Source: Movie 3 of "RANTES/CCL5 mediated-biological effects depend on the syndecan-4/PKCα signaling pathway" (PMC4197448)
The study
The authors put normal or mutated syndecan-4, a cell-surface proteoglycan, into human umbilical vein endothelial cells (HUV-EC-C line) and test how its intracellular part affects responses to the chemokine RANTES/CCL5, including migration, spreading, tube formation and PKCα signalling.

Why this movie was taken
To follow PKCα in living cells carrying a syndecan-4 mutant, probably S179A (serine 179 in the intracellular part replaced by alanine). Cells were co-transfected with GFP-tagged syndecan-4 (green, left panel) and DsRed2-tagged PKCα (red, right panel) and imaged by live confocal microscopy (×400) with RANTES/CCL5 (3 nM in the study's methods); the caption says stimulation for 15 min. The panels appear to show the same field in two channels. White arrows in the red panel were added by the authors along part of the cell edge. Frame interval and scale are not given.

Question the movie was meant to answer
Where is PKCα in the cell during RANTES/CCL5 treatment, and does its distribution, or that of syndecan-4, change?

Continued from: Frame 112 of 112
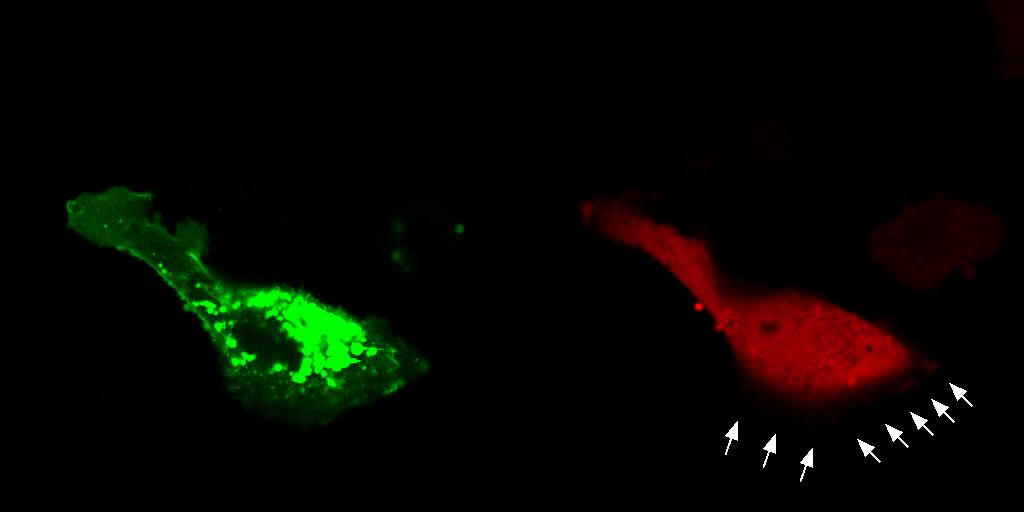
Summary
Syndecan-4 is a surface proteoglycan that can bind chemokines outside the cell. In other work, its cytoplasmic tail, with PIP2, docks and activates PKCα at the membrane, and phosphorylation of serine 179 blocks this [PMC10708377]. The mutant here is almost certainly S179A. Frame interval is unknown and many frames repeat the previous image, so times are frame numbers.

PKCα began mainly cytosolic, with a probable nuclear pool (frame 1), and remained so to frame 112. Its stepwise brightening (frames 5–10, 33) was shared by a neighbouring cell and reflects detection; slower dimming is probably bleaching or focus.

Syndecan-4 was more dynamic. Its perinuclear store compacted by frame 30, formed a nearly continuous band along the nucleus by frame 53, and showed repeated fingers toward the pointed end, most clearly around frames 64–110. Carriers moved through the process, probably on microtubules.

Around frames 30–40 one flank of the neck blurred and faded in both signals, probably retracting or lifting. The pointed end repeatedly tapered, withdrew and swelled. Around frames 73–81, a tip bead and a streak in a lobed edge contained PKCα. Both weakened by frame 96, while syndecan-4 at the tip rose to about frame 92, fitting cytosol entering and leaving temporary protrusions better than stable docking.

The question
The authors' caption says the arrows mark membrane-localised PKCα. In this cell, PKCα stays in the cytosol and probably the nucleus, without sustained accumulation along that margin. Frames 1, 30, 53 and 112 show its edge fading outward without a rim; frames 73–81 show the closest approach, still dimmer than the cell body. Syndecan-4 redistributes among internal vesicles and changing protrusions, but most PKCα does not follow.

The companion wild-type movie looks similar: PKCα is mostly diffuse, and faint beads and ruffles at its arrowed edge (strongest near frame 80) also stay below the cell-body level. The L188QQ movie is diffuse and has no arrows. These single cells therefore do not show a clear mutant difference at the edge. The movie answers the localisation question fairly clearly for this cell, but the RANTES/CCL5 question only partly: the time of addition and an unstimulated period are missing, and diffuse PKCα could hide a small membrane-bound fraction.

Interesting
First, PKCα fills the nuclear area around a dark nucleolus at about the level of the cytosol, whereas in the wild-type cell the nucleus is about 20% dimmer. A nuclear pool could phosphorylate nuclear targets, or simply reflect overexpression. I am fairly confident of the location, not of a mutant effect, since each is one cell and cytosol above or below contributes; a DNA dye, z-stacks and endogenous PKCα staining in many cells would test it.

Second, the strongest PKCα concentration is not at the arrows. A bead on the unarrowed flank, present from frame 1 and marked by syndecan-4 throughout, is about 1.7 times the adjacent cytosol by frame 22 and stays at the detection limit for most of the time after frame 51. It may be local docking, a pinching bleb that traps PKCα, or clumping of the tagged kinase. Confidence in the enrichment is high, in its cause low; a membrane dye, a cytosolic volume marker and photobleaching could separate these.

Third, a neighbouring PKCα-expressing cell with only a few syndecan-4 spots shrinks to about frame 45, sprouts rounded lobes by frames 53–77, then merges them into a smooth outline nearly twice as large by frame 112. Blebs are usually withdrawn in 1–2 minutes [PMC4632591]; these are absorbed instead, so contraction followed by re-spreading is likelier, and may not need high mutant expression. Confidence is moderate; an actin reporter, myosin inhibition, and untransfected and unstimulated controls would test this.

